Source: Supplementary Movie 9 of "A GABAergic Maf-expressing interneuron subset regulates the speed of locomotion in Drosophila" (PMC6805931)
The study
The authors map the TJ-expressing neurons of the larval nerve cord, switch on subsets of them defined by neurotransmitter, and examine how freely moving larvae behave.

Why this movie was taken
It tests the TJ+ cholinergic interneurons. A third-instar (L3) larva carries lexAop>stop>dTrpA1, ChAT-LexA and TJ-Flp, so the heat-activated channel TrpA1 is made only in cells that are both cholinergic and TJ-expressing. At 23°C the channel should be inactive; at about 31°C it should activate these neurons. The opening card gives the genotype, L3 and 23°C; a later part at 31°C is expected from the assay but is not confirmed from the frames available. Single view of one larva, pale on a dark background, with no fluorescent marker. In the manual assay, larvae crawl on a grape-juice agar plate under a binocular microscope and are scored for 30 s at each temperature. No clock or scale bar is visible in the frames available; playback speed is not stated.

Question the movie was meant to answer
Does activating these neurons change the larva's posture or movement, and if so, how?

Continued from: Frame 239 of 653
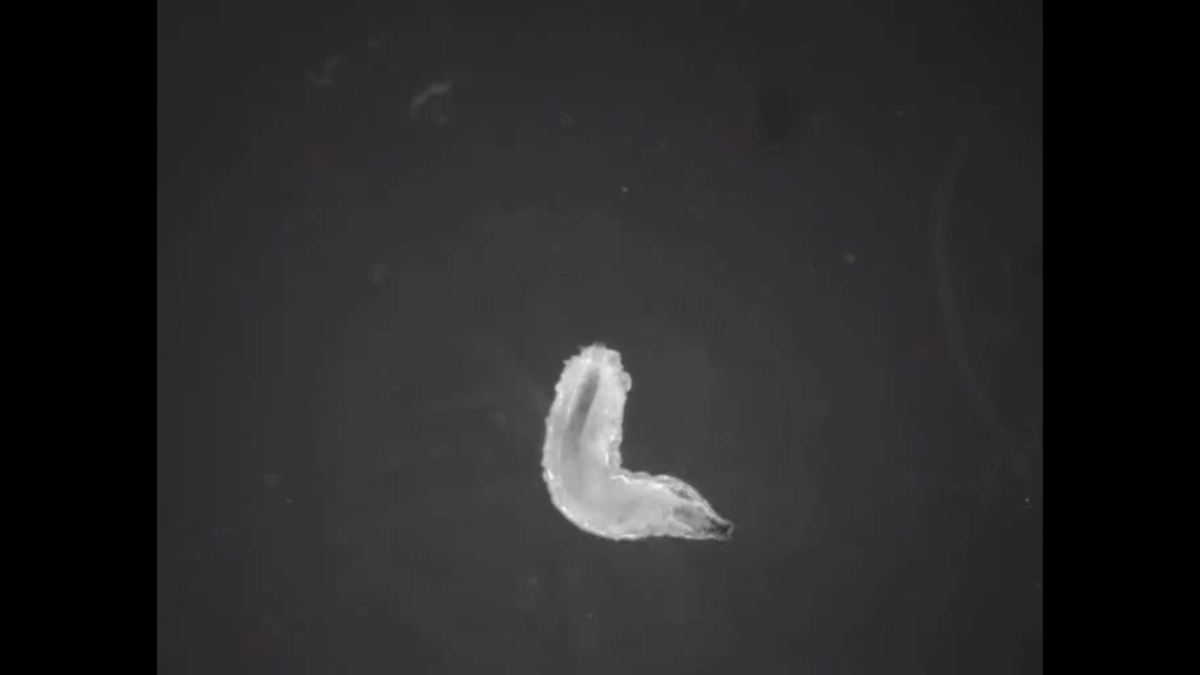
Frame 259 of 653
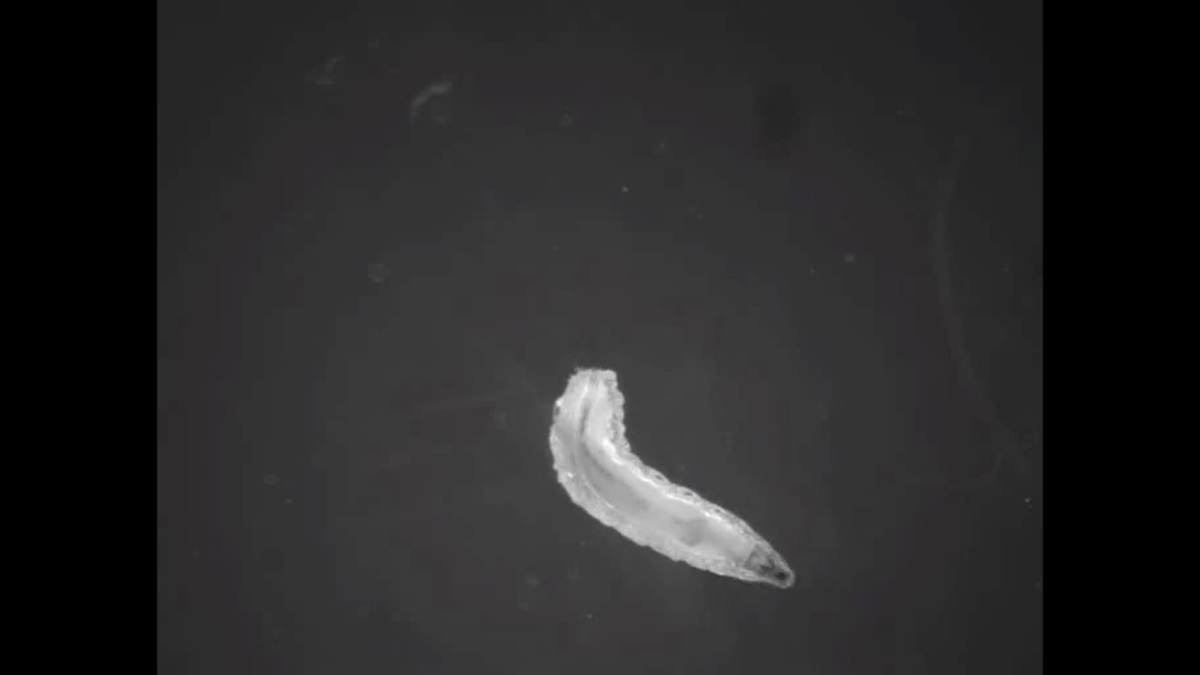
The larva now commits to the second-side heading: its front reaches out in short steps and the tail at last begins to follow, so the circuit is moving from head casting back toward propulsion. The head draws in and blunts, then extends quickly into a narrow snout; two smaller blunt-to-pointed cycles follow, the last ending in a longer reach. The head gains about a quarter of a body length overall. The tail moves less than a tenth, mostly at the end, and the body lengthens slightly.

These snout cycles probably reflect alternating retraction and extension of the head and mouth hooks, either probing the agar or renewing a hold on it. The bend opens well beyond a right angle and now lies in the rear half, as expected if inner-side muscles in the middle segments relax while the rear still points along the old heading. No full stride is evident yet, but the baseline turn is resolving normally, with no posture held fixed.

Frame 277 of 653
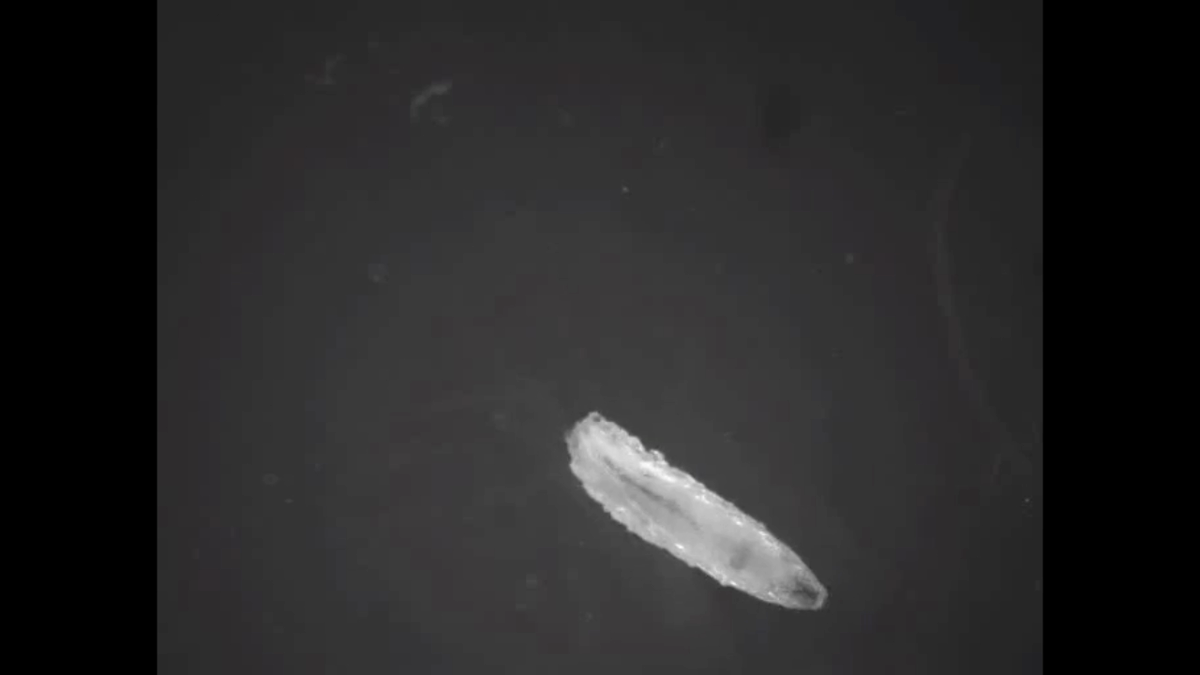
The larva completes its turn: the rear swings into line with the new heading and a new stride then begins, so the circuit has returned from steering to propulsion. The snout first extends slightly and stops. The tail then shifts quickly behind it and the rear bend opens into a nearly straight trunk, probably because the inner-side muscles of the rear segments relax while those on the outer side shorten. The dark internal patch barely advances during this step, so it is mainly realignment.

After a hold, tail, patch and head surge forward together. The patch travels farther than either end and comes closer to a snout that is now drawn in and blunt, as expected if the viscera slide forward ahead of the body wall before the head extends. The body is about a tenth shorter, so this stride looks unfinished.

The tail has followed, so the second heading is accepted, and even a deep baseline bend resolves fully into coordinated crawling.

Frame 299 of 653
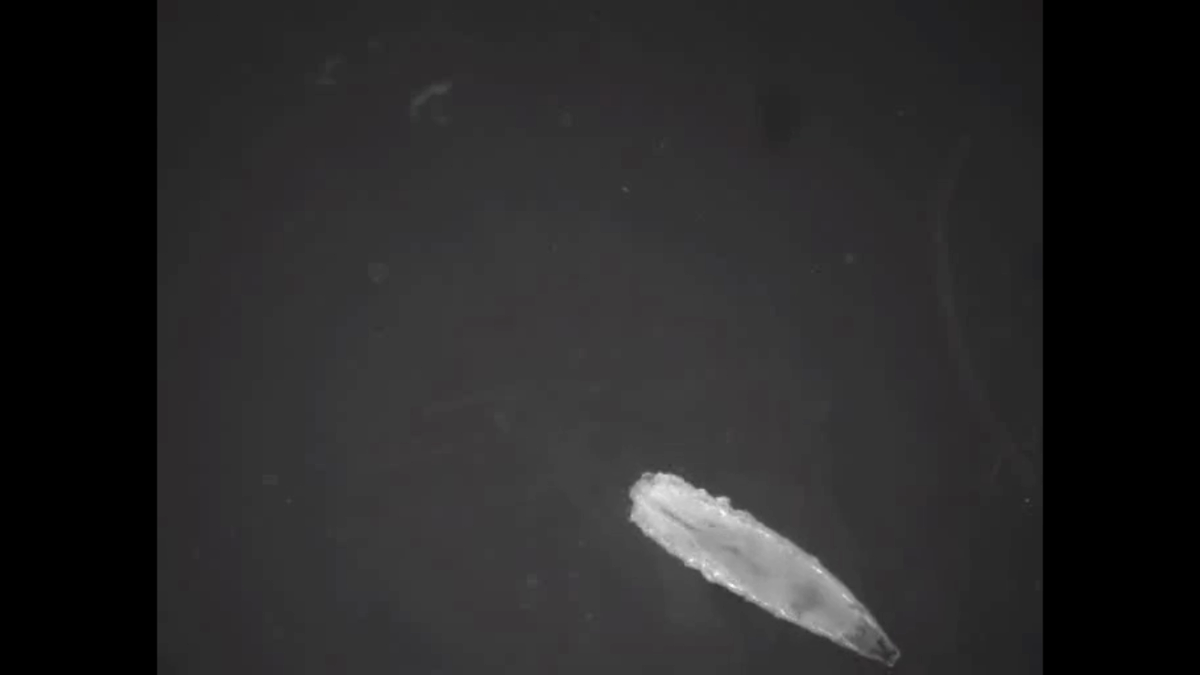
The larva completes the stride left unfinished and follows it with another, so its circuit now propels the body steadily along the heading it chose. The drawn-in snout first lengthens to a narrow point, with smaller advances of tail and dark internal patch. This supports the earlier view that head extension ends the cycle. All three then nearly stop.

After this hold the snout becomes blunt again while the patch slides forward more than either end. The head then stretches out, making the body longest, and the tail catches up last, while the head stays put, bringing the body back toward its resting length. The tail's late gain therefore probably closes this stride. Viscera leading the tail suggests internal movement only loosely tied to the rear wall, though the gut could also be shifting by itself.

Head and tail each gain a little over a quarter of a body length. The nearly straight trunk implies balanced left and right muscle activity, consistent with TJ+ cholinergic neurons not being forcibly activated at 23°C.

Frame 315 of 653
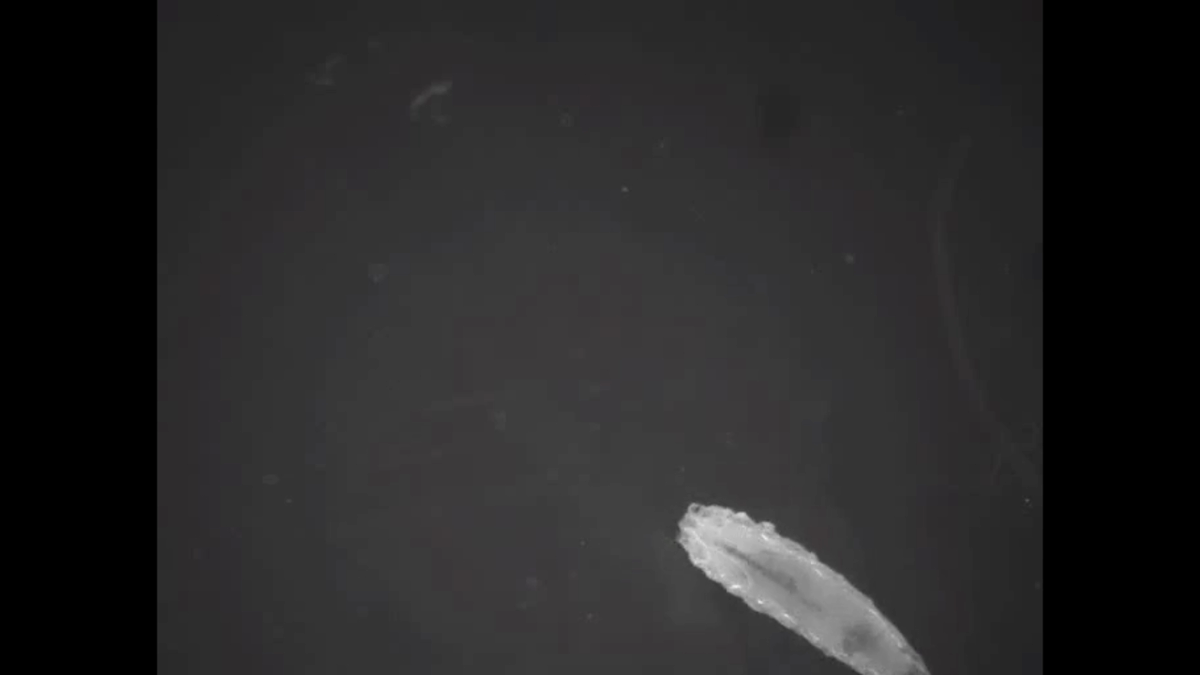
The larva's locomotor circuit produces another forward stride along the chosen heading, carrying the head out of view. After a short hold, tail and dark internal patch creep forward while the head tip barely moves and the snout draws in and blunts, as expected if the front segments shorten against a held head. A quick surge then carries the whole visible body forward before it slows. Tail and patch each gain about a fifth of a body length. During the surge the dark rear streak, probably gut contents, also moves away from the tail end, further evidence that the viscera slide within the body wall.

Whether the head stretches out last this time cannot be seen. The regular cycle and lack of arrest still fit unforced TJ+ cholinergic neurons at 23°C.

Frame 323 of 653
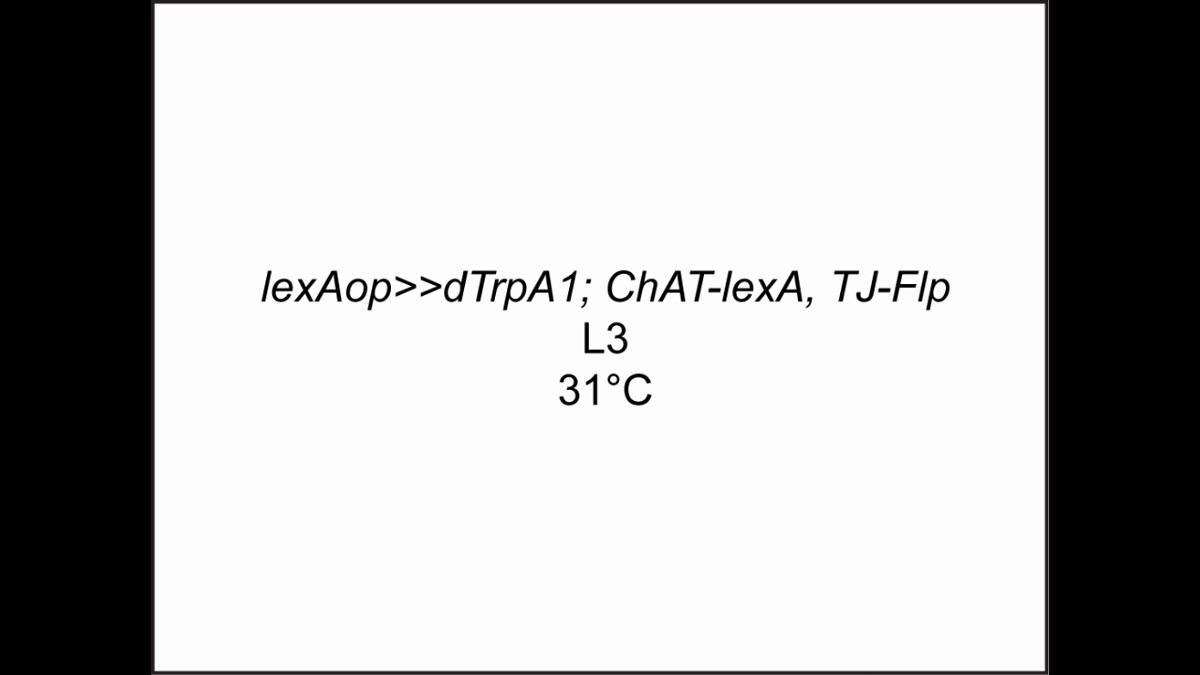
The experiment now moves from baseline to forced activation: the new card gives the same genotype and stage at 31°C, confirming the expected warm segment. At this temperature dTrpA1 should open and let cations into the TJ+ cholinergic neurons, depolarizing them. Because heat reaches every channel-bearing cell, the neurons would probably fire together and for long periods, overriding the segment-by-segment and left-right timing that crawling needs. Depending on their targets, this could shorten the body through broad motor excitation, slacken it through inhibitory partners, or bias wave direction or bending.

No animal is visible, so no response can be reported, and the warming itself is not shown; the next larva may or may not be the same individual. The 23°C segment showed repeated forward strides, short holds and deep bends to both sides that relaxed. A meaningful change would therefore be a sustained posture, lost or reversed propulsion, or bends that fail to release, judged against heated controls.

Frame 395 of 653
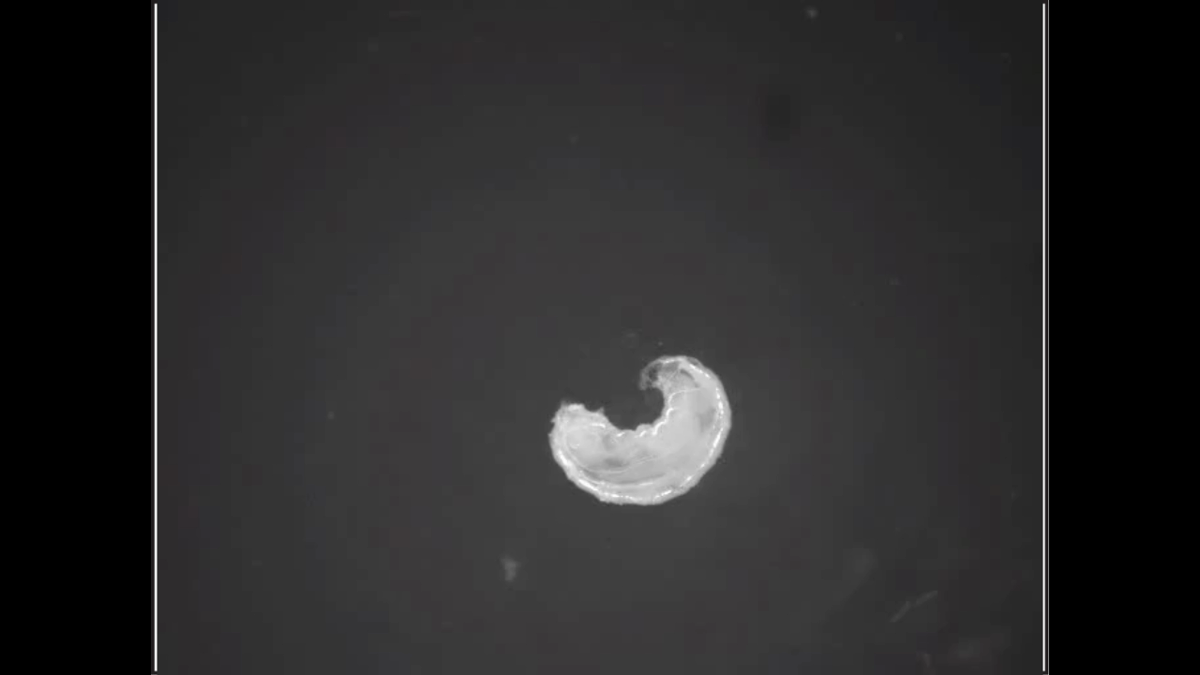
At 31°C the larva is curled into a deep C, with head and tail drawn toward each other, a posture not reported in its baseline crawling. Baseline bends were concentrated in one part of the trunk while the rest stayed fairly straight. Here the curve runs through nearly every segment, and even the head tip, with its dark mouthparts, is tucked inward. The inner body wall is puckered into folds while the outer wall is stretched smooth, so longitudinal muscles along the inner side are probably shortened together rather than in sequence.

This fits TrpA1-driven TJ+ cholinergic neurons exciting, directly or through partners, motor neurons of one muscle field across many segments. The inner side may be ventral, with the larva lying on its flank, but a lateral bend is not excluded.

The curl was already present when the animal came into view here, and one posture cannot show whether it is held. Persistence, loss of crawling and heated controls remain the tests.

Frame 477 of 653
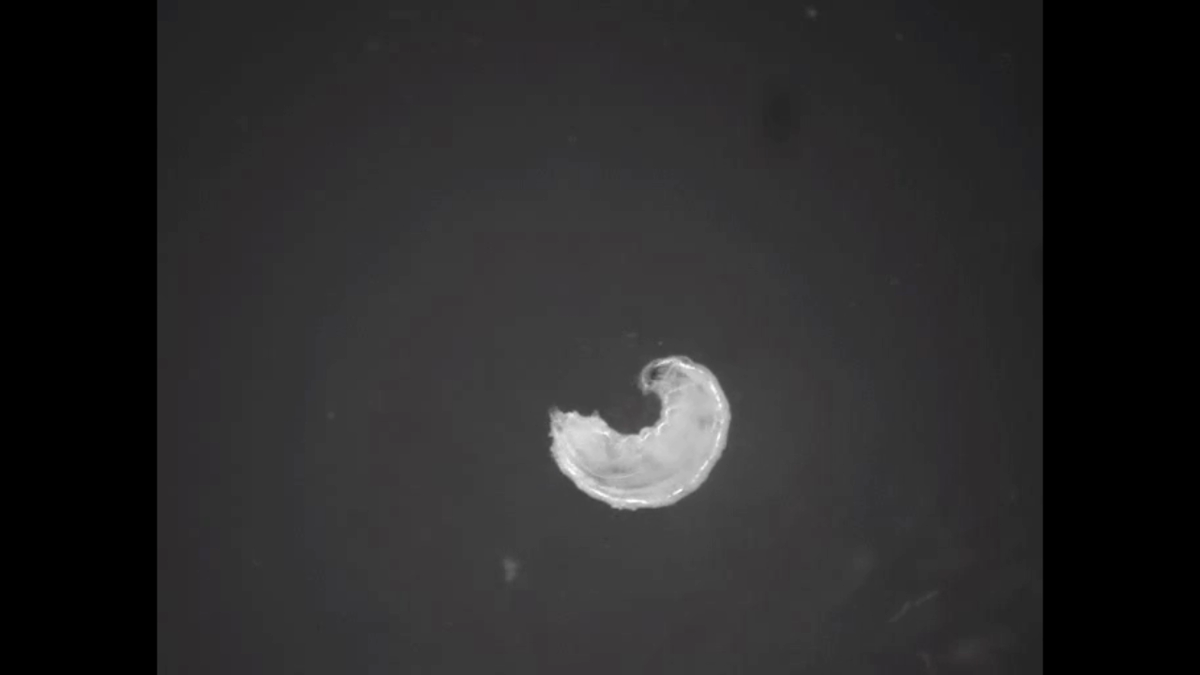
The larva holds its C-shaped curl throughout and makes no stride, so crawling is arrested over this interval and the posture is sustained rather than a passing bend. In a similar number of baseline frames, this assay's 23°C larva unwound a deep bend and resumed crawling; here the arc barely opens and the body stays in place, though playback speed might differ between segments.

Both ends keep working. The tail pushes out from a rounded to a pointed shape, draws in, extends again, and is drawing in once more at the end; each excursion is only a few per cent of the baseline body length. The tucked head tip repeatedly bends and reaches. No propulsive wave follows through the front half of the trunk. Tonic drive to the inner-side longitudinal muscles, from heated TJ+ cholinergic neurons acting directly or through partners, probably overrides the sequential contraction and relaxation that propulsion needs.

A line near the outer wall of the rear half could be a dorsal tracheal trunk, and the tail projection at the outer corner could be spiracles. Both would favour a ventral curl with the larva on its flank. In other work, warming TrpA1 in some sparse interneuron lines draws head and tail ventrally together, sometimes permanently (PMC4938655). Heated controls are still needed to assign the arrest to TrpA1.

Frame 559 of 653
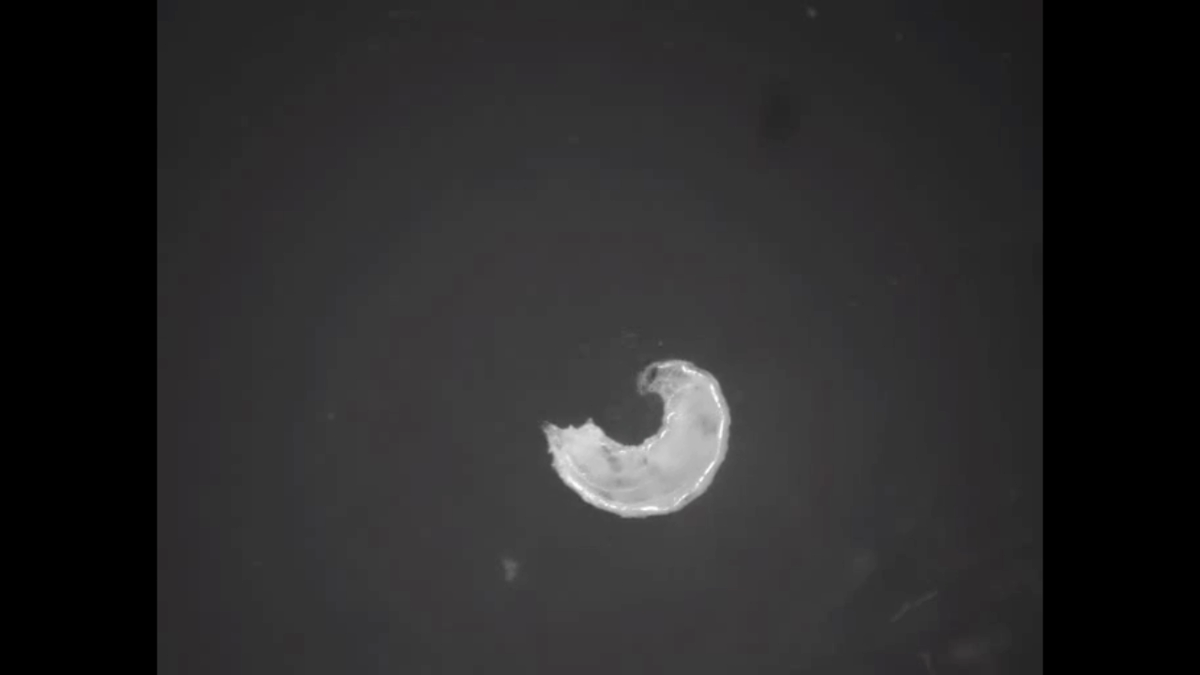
The larva stays curled and makes no stride, so the arrest now spans about 160 frames since the curl was first described. Tonic shortening of the inner-side longitudinal muscles probably persists across most segments, as expected if TrpA1 keeps depolarizing the TJ+ cholinergic neurons while the animal is warm.

Within this posture the tail tip keeps cycling: it draws in and re-extends about three times, roughly every 30 frames, always by only a few per cent of the baseline body length. The tucked head with its mouthparts also keeps bending and reaching. The terminal segments' muscles can therefore still contract and relax, but no wave travels from the tail through the trunk. The tail cycles may be wave starts that fail to spread: either the terminal motor circuits partly escape the forced drive, or the held trunk cannot pass the wave on.

The inner gap widens a little and some inner folds smooth out, so muscle shortening there may have eased slightly, though a small roll of the body could look similar. Dark internal patches also shift in the rear half, probably gut contents moved by local contractions or gut motility. Uncurling has not followed.

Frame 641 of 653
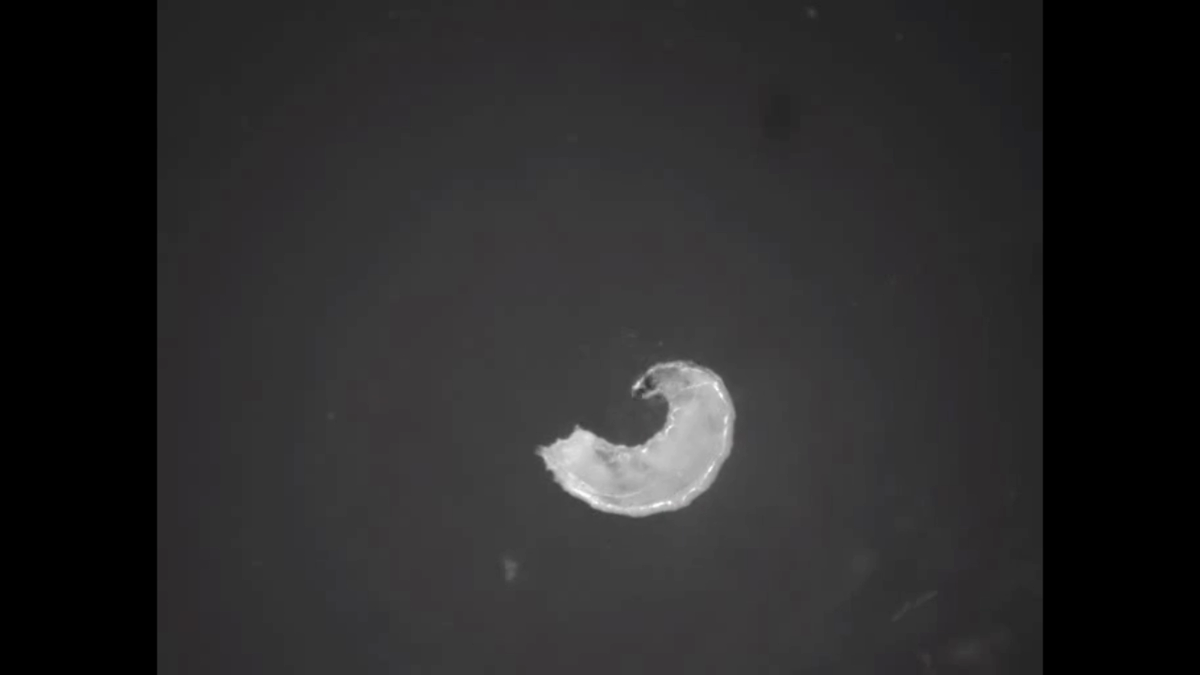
The larva remains curled and makes no stride, so the arrest now spans nearly 250 frames, almost to the end of the movie. The trunk keeps its arc and its folded inner wall, as expected if heated TJ+ cholinergic neurons, directly or through partners, keep motor neurons of the inner-side muscles firing across many segments. The slight easing in my last note has not progressed to uncurling.

The two ends stay mobile, and the tail now makes its largest movements of the warm segment. Twice it draws in and rounds by about 7% of the baseline body length and then pushes out again to a ragged point. A baseline stride moved the tail nearly three times as far. The head keeps bending and reaching, at times as a narrow, inward-hooked snout with its dark mouthparts exposed. Terminal muscles can therefore still alternate, yet the outer wall of the front half hardly shifts while the tail draws in, so the block is in coordinated propulsion rather than general paralysis.

A fine line running from near the outer wall into the head is probably a trachea, which modestly favours a ventral curl. Lasting curl and lost crawling answer the movie's question for this animal; heated controls must show that the channel is responsible.

